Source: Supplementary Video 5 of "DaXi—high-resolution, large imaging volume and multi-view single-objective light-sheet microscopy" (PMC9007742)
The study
The authors build a light-sheet microscope that lights and views the sample through one objective, and try it on living samples including zebrafish embryos and Drosophila egg chambers.

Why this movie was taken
It is a test of nuclear segmentation and cell tracking on a developing zebrafish embryo, from roughly 12 to 18 h after fertilization. The line is tg(h2afva:h2afva-mCherry), a histone fusion that labels all nuclei (561 nm excitation). The paper's time-lapse embryos were anaesthetised with tricaine, in soft 0.1% agarose at 28 °C. Two views, covering 2,200 × 800 × 300 µm, were taken every 30 s for 6.6 h (791 time points); voxels are 0.440 × 0.440 × 1.806 µm. The movie opens with a title card. The last frame, a close view, has a clock in minutes (349.8 min). Its purple-to-yellow colours are probably nuclear signal brightness, and the thin pale line probably a cell track; neither is labelled. In whole-embryo views, track colour gives the direction of the flow field. No scale bar is visible in the frames seen.

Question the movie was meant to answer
Can individual nuclei be segmented and followed over time in the embryo, and how do they move?

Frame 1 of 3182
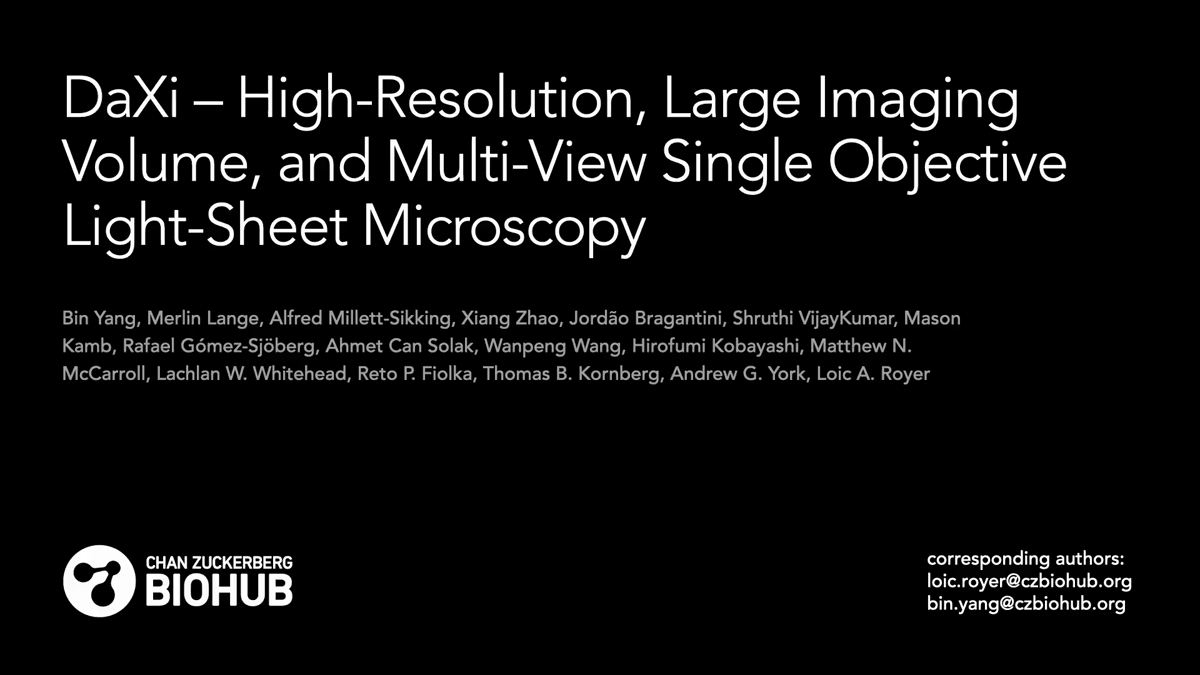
The system is a zebrafish embryo in the segmentation period, about 12 to 18 h after fertilization, when gastrulation is over and the body axis is being built. From other work, embryos at this stage add a somite pair roughly every 30 min as presomitic mesoderm matures. Meanwhile, tailbud progenitors feed the lengthening trunk, the notochord extends, and the neural keel becomes a rod as its cells intercalate and divide near the midline.

Every nucleus carries H2A.F/Z fused to mCherry, a histone variant built into chromatin. The reporter therefore marks where each cell is and can show its chromosomes condensing and separating in mitosis, but it leaves membranes and cell identity unlabelled. Tricaine blocks voltage-gated sodium channels and so suppresses the muscle twitches that begin late in this window, while soft agarose leaves the axis some room to grow.

The experiment asks whether single nuclei can be followed through crowding and division. Sampling every 30 s should help, since a nucleus probably moves less than its own diameter between time points. Tracks combine a cell's own migration with its displacement by growing tissue, so neighbours must be compared to separate the two.

This frame is a title card, so the embryo's starting state is not yet visible.

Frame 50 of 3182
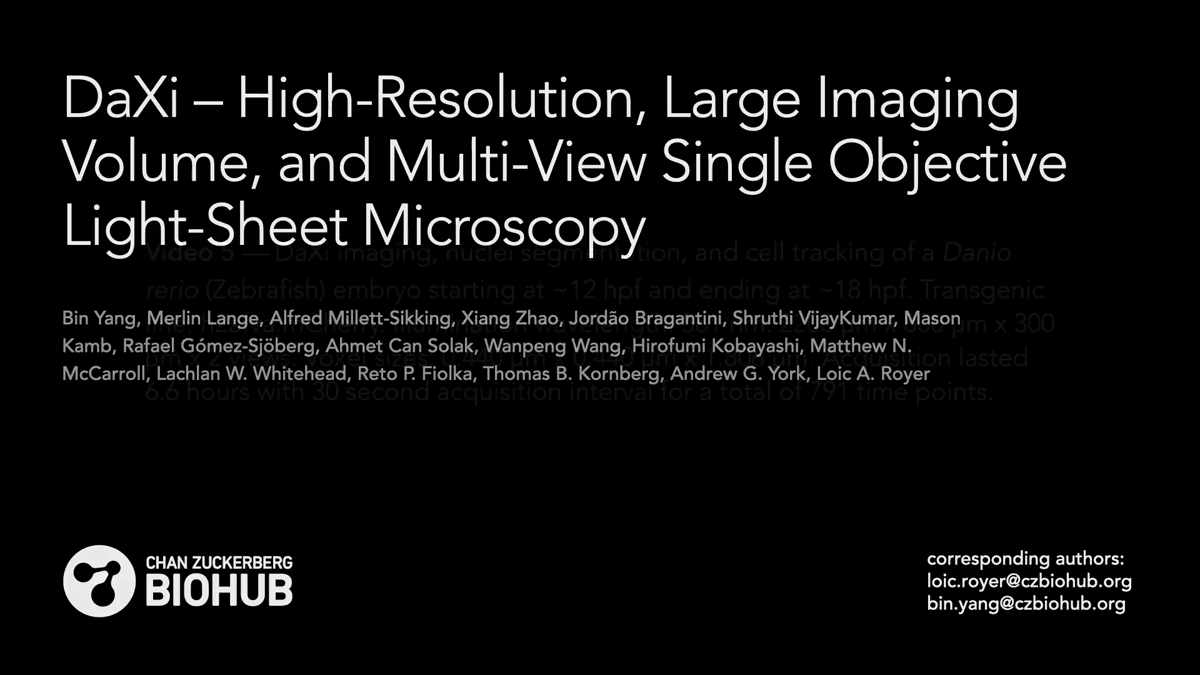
The embryo is still not in view: the title is only giving way to a caption naming the zebrafish line and the recording, so no cell has been seen to move or divide yet, and the first note stands.

The caption's 6.6 h from about 12 h after fertilization does set what to expect. At the rate of one somite pair roughly every 30 min known from other work at 28 °C, a normally developing embryo would add about 13 pairs, going from roughly 6 to nearly 20 while its tailbud lifts off the yolk. Mitosis in such embryos takes some tens of minutes, so a dividing nucleus should be sampled dozens of times at 30 s intervals. That should help link daughters to their mother, although crowding in the neural tissue and tailbud could still break tracks.

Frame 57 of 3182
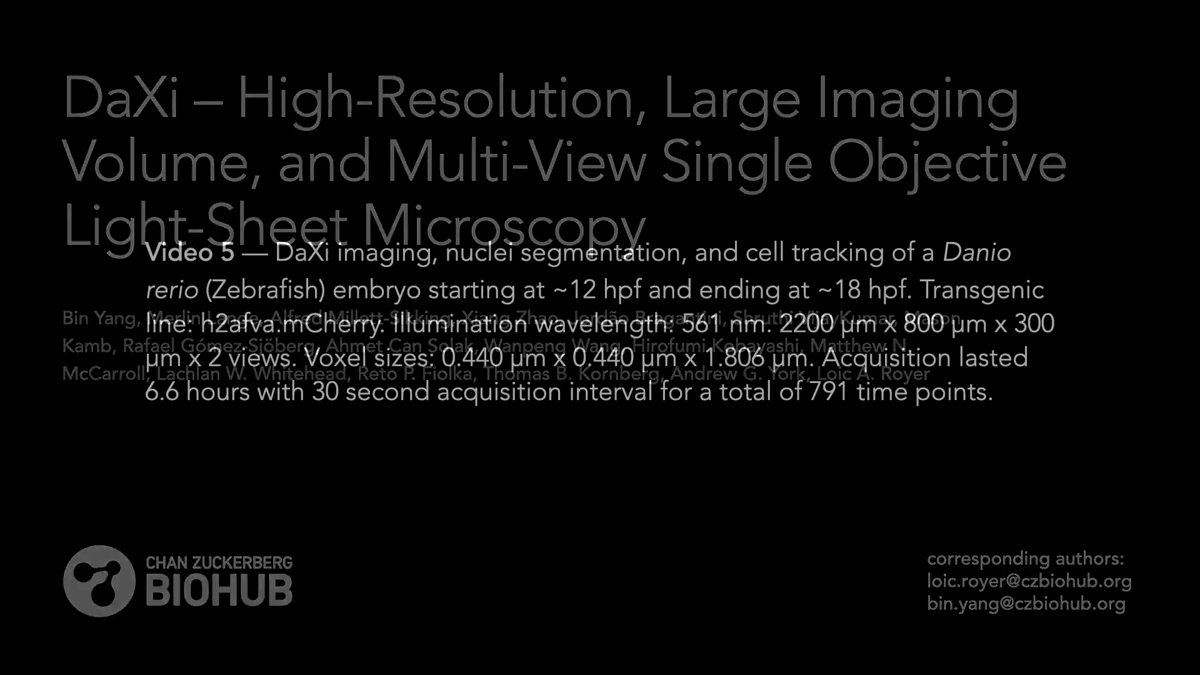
The embryo is still hidden behind its caption, now legible, so the movie shows no cell behaviour yet and the earlier expectations remain untested.

The stated voxel size does bear on which cells should be easiest to follow. Zebrafish nuclei at this stage are typically some 5 to 10 µm across, so each would span roughly 11 to 23 voxels sideways but only about 3 to 6 in depth. Tightly packed, elongated neural progenitor nuclei would therefore probably be most easily merged where they overlap in depth, while flat, well-spaced nuclei of the surface layer should separate more readily.

One refinement to the previous note: although a whole mitosis may be sampled dozens of times, chromosome separation at anaphase usually takes only a few minutes, so the step that links mother to daughters would fall within a handful of time points.

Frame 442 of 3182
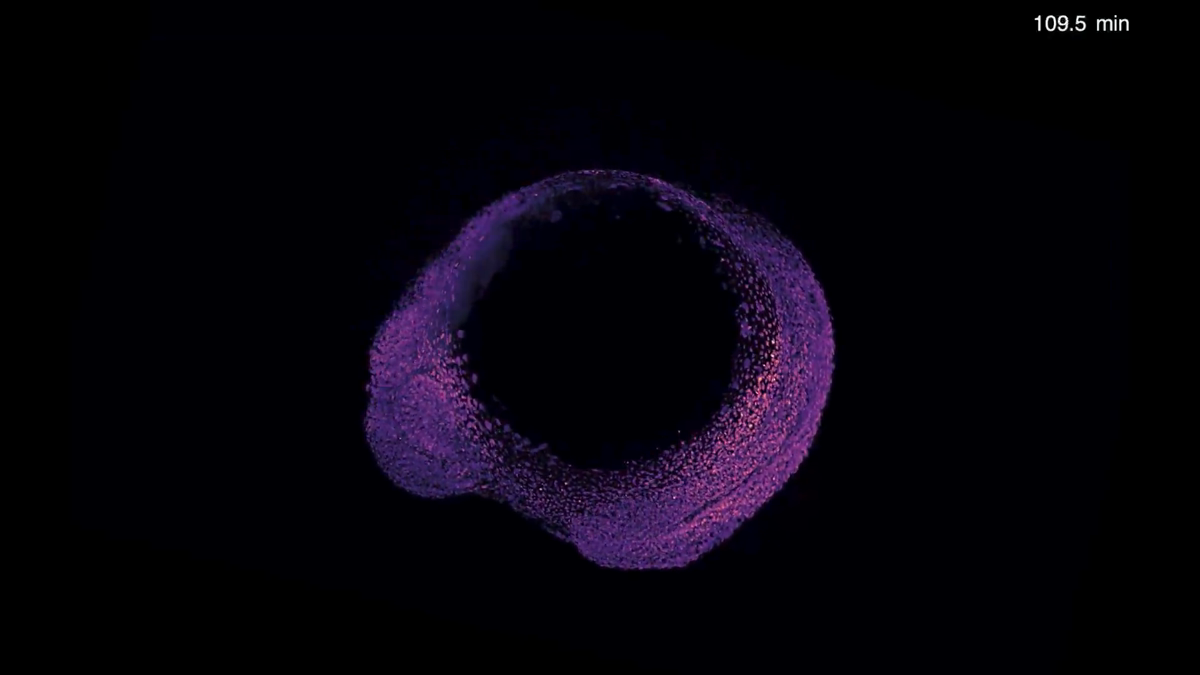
The embryo is now visible, its body wrapped around the yolk, and it is shaping its two ends at about 12 to 14 h after fertilization. The head end is probably the bulge facing the other end across a short gap. Inside it, nuclei come to outline an oval, probably an optic vesicle pushing out from the forebrain. The opposite end thickens from a thin taper into a blunt mound, probably the tailbud. The axis likely lengthens as progenitors leave the bud and cells intercalate.

From about 90 min the dense band of nuclei behind the head thins and dims. This is too fast for cell loss, so the embryo has probably begun to roll, carrying that region out of the imaged depth. The display also turns slowly in the second half, which swings the tail toward the former head position, so the mound's apparent advance is not all growth.

Dark lines between dense bands of nuclei along the posterior trunk become clearer, perhaps as notochord, neural and paraxial tissues separate. Larger, sparse nuclei fringing the yolk probably belong to surface cells or the yolk syncytial layer. Three or four somite pairs would be expected, but neither somites nor mitoses are resolved.

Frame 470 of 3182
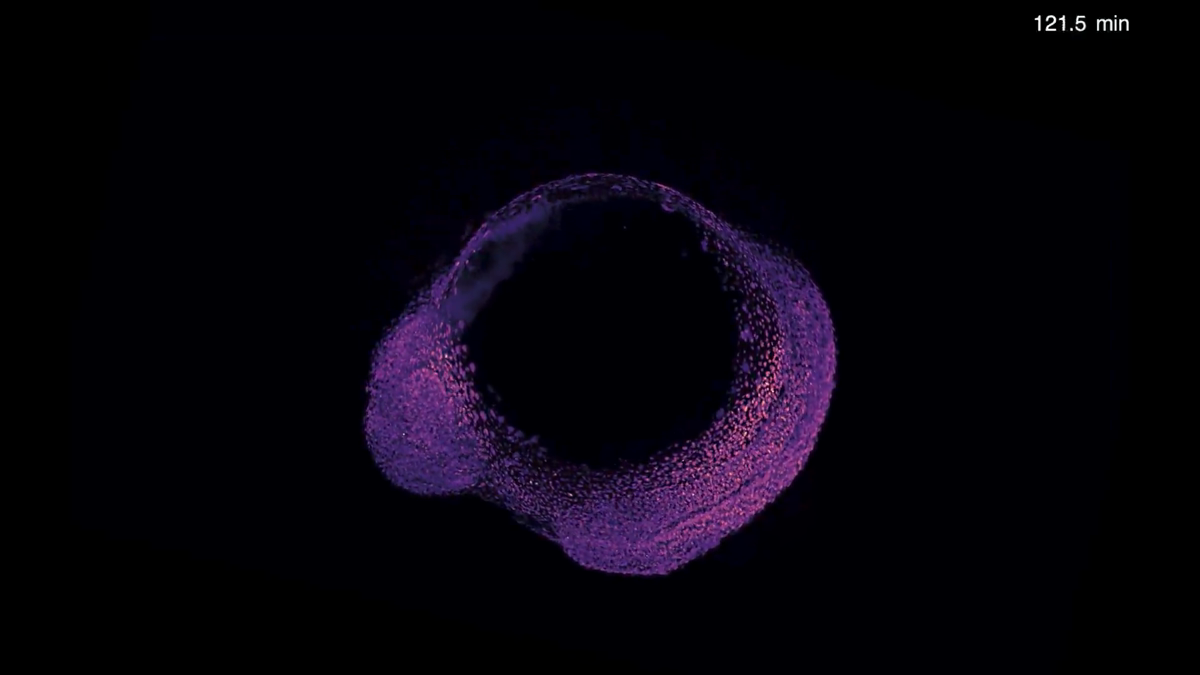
The embryo's tail edge creeps toward the head in small, fairly even steps over these 12 minutes, but only part of this is likely to be axis extension. The whole display is turning slowly in the same sense, and a turn of a few degrees would move the tail edge about as far. Any real lengthening would probably come from progenitors leaving the bud and cells intercalating. The dark seam between nuclear bands still runs into the mound, consistent with tissues staying separate as they extend.

The broad band of nuclei just behind the head shrinks to a thin rim with elongated nuclei over the yolk. Convergence or cell loss could hardly do this so fast, so the trunk there has probably moved out of the imaged depth as the embryo rolls, exposing flattened surface cells. The oval in the head sharpens over the same interval, so it may be coming into view as much as an optic vesicle is growing. Somite borders and mitoses remain unresolved.

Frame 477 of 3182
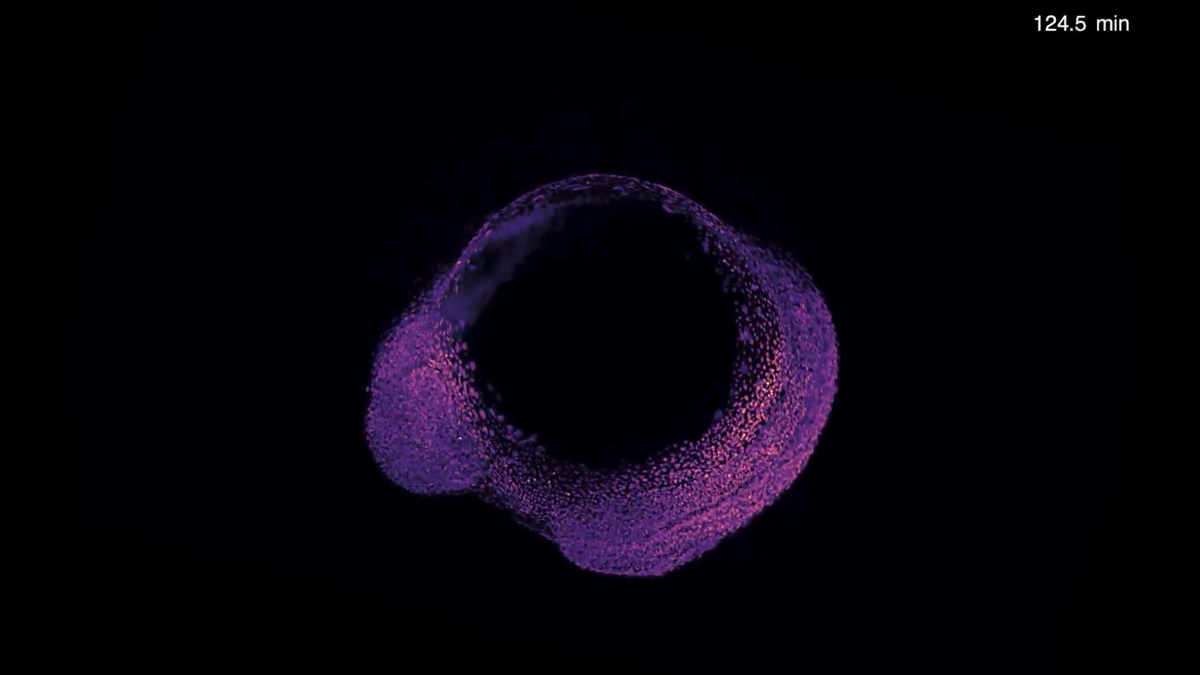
The embryo's overall form barely changes over these 3 minutes, about a tenth of a somite cycle at the usual rate. The probable tailbud edge moves toward the head by no more than a few nuclear widths, too little to measure a rate, though it fits the slow extension noted earlier. The larger, dimmer nuclei scattered along the yolk margin hold their places, which argues against a shift of the whole embryo. If they belong to the yolk syncytial layer, which in other work stops dividing before gastrulation, stable numbers and positions would be expected.

The dark seams in the posterior trunk persist and look more layered by the end, while the oval in the head fills with brighter nuclei and its outline softens. Tissue remodelling would probably be slower, so a small change in displayed depth likely contributes, weakening the case for visible optic vesicle growth. Individual divisions and somite borders remain unresolved.

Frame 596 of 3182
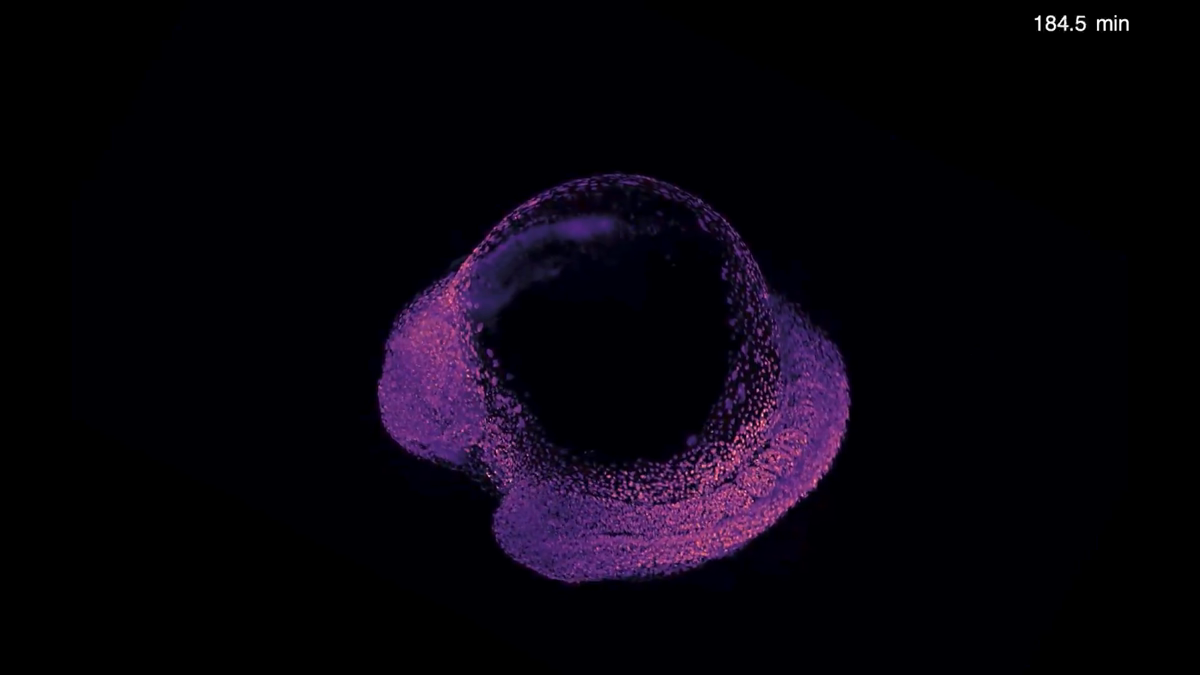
The paraxial mesoderm is now visibly segmented, so somites are resolved for the first time. Curved, nucleus-poor clefts emerge faintly in the mid-trunk within about 20 minutes, then separate at least four rounded blocks by the end, while tissue nearer the tailbud stays unsegmented. In other zebrafish work, a segmentation clock sets each boundary and Eph/ephrin signalling and fibronectin stabilise it. About two new pairs are expected in an hour, so some of these blocks probably formed earlier and became visible as their clefts deepened or as the turning view brought the trunk's flank to face the viewer.

The probable tailbud takes the form of a blunt, overhanging lobe and the gap to the head looks narrower. The display turns by well over ten degrees during this hour, moving head and trunk the same way around the yolk, so much of this apparent advance is perspective, although the tailbud's change from mound to lobe suggests real outgrowth. A longitudinal gap in the tail suggests axial tissues are separating further.

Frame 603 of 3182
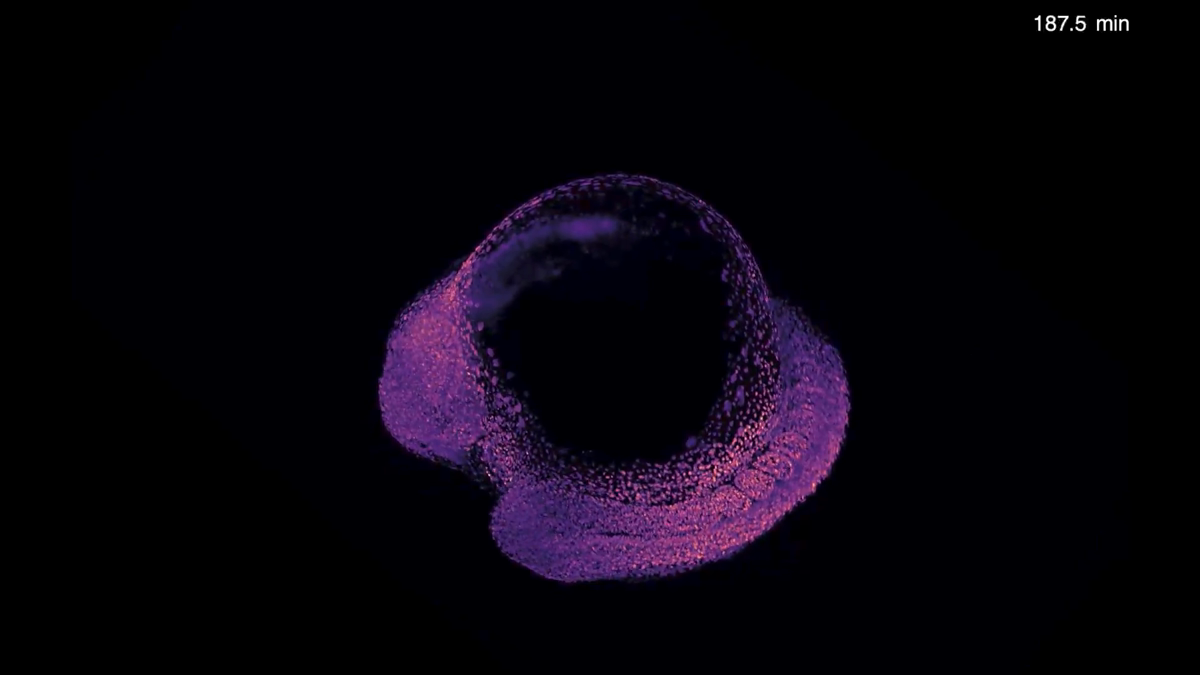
The youngest visible somites now look like rounded blocks with nuclei arranged around their edges and a sparser core, consistent with paraxial cells becoming epithelial. In other zebrafish work, outer somite cells polarise into an epithelium around a mesenchymal core, pulling apart from their neighbours as fibronectin gathers in the clefts.

The clefts around these blocks look sharper within about a minute, while those farther forward look fainter. That is too fast for boundaries to form and dissolve, and a refreshed picture and slowly turning view are enough to explain it, so it is not evidence that the trunk itself moved. No new somite can be counted, as expected for a tenth of a cycle.

The large nuclei at the yolk margin keep their places, and the tailbud edge moves toward the head by roughly a nuclear width, too little to separate extension from the turn of the view. Tissue near the tailbud remains unsegmented.

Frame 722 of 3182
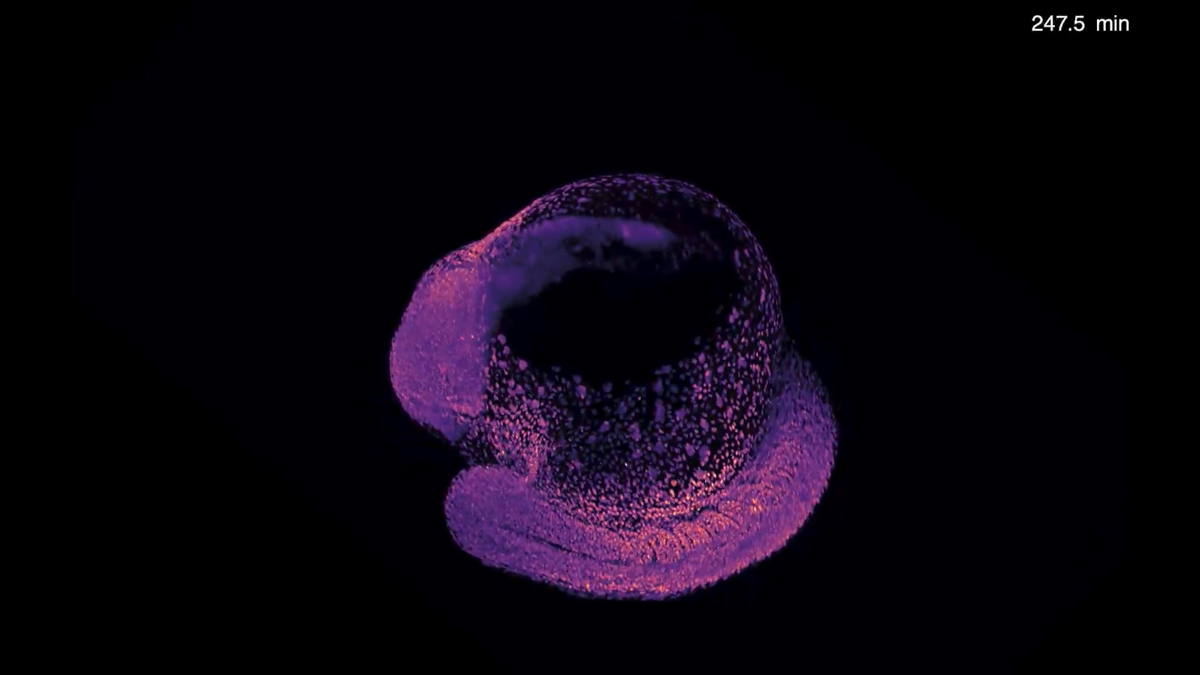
The embryo is extending its tail while segmentation proceeds, now at about 16 h after fertilization. The tailbud's base tapers into a longer, freer lobe over the hour, and the tip comes to lie beneath the head. The display keeps turning and tilting, which exaggerates how close tail and head appear, but the change from mound to free lobe is a change of shape and supports real lengthening. The slit along the tail persists, fitting axial and paraxial tissues elongating side by side.

The rounded somites give way to a row of narrower blocks reaching closer to the tailbud, partly because the trunk is now seen from another angle. About two new pairs are expected, but the changing view prevents a reliable count.

Two nuclear populations, large dim and small bright, progressively fill the dark face of the yolk, fastest in the last 20 minutes. Epiboly normally encloses the yolk by 10 h, so this is probably not new coverage or proliferation. More likely, existing yolk syncytial nuclei and overlying surface cells enter the imaged depth as the yolk beside the trunk changes shape or rolls, with the tilt of the view making more of that face visible.

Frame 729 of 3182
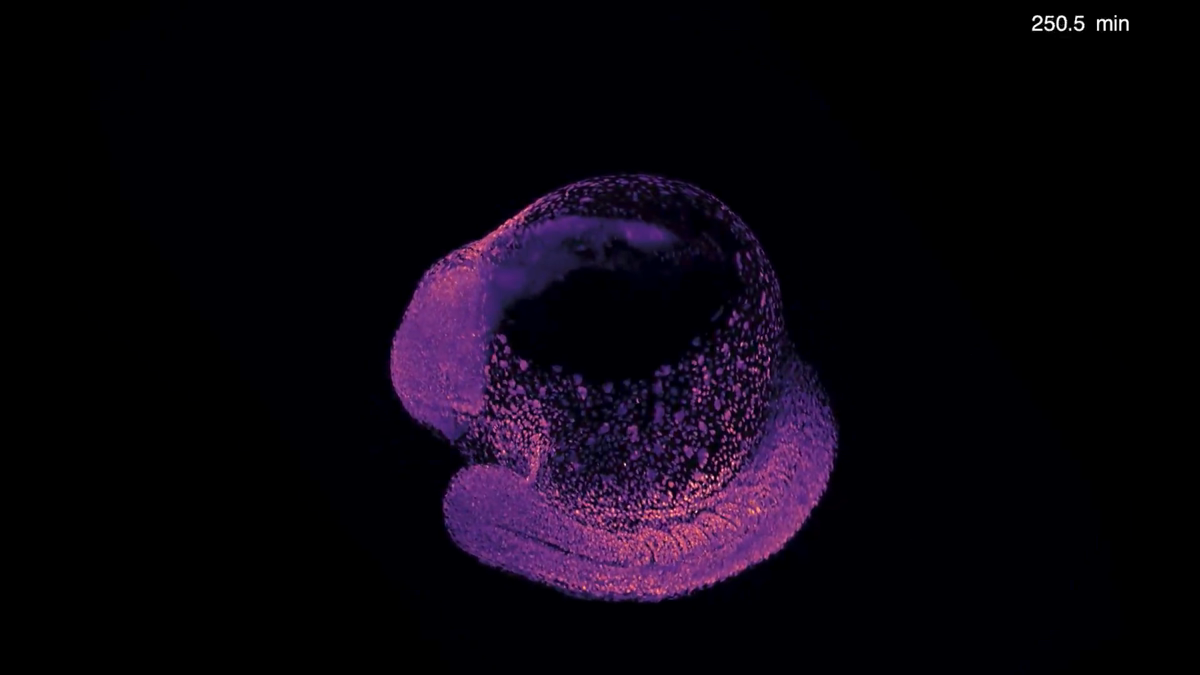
The embryo changes little over these 3 minutes, about a tenth of a somite cycle. The tailbud tip advances toward the head by at most about a nuclear width, too small to measure a rate or to separate growth from the slow turn of the view.

The mid-trunk somite clefts keep their spacing and curvature, as expected of established boundaries, and no new one can be counted. The large and small yolk nuclei also hold their relative positions, and the dark area barely shrinks over so short a time. Stable neighbours fit a sheet of surface cells over non-dividing yolk syncytial nuclei, and make these nuclei good tracking candidates.

A narrow, dense column of nuclei persists where the tailbud meets the yolk, probably surface ectoderm folded and seen edge-on as the tail lifts away. Individual mitoses remain unresolved.

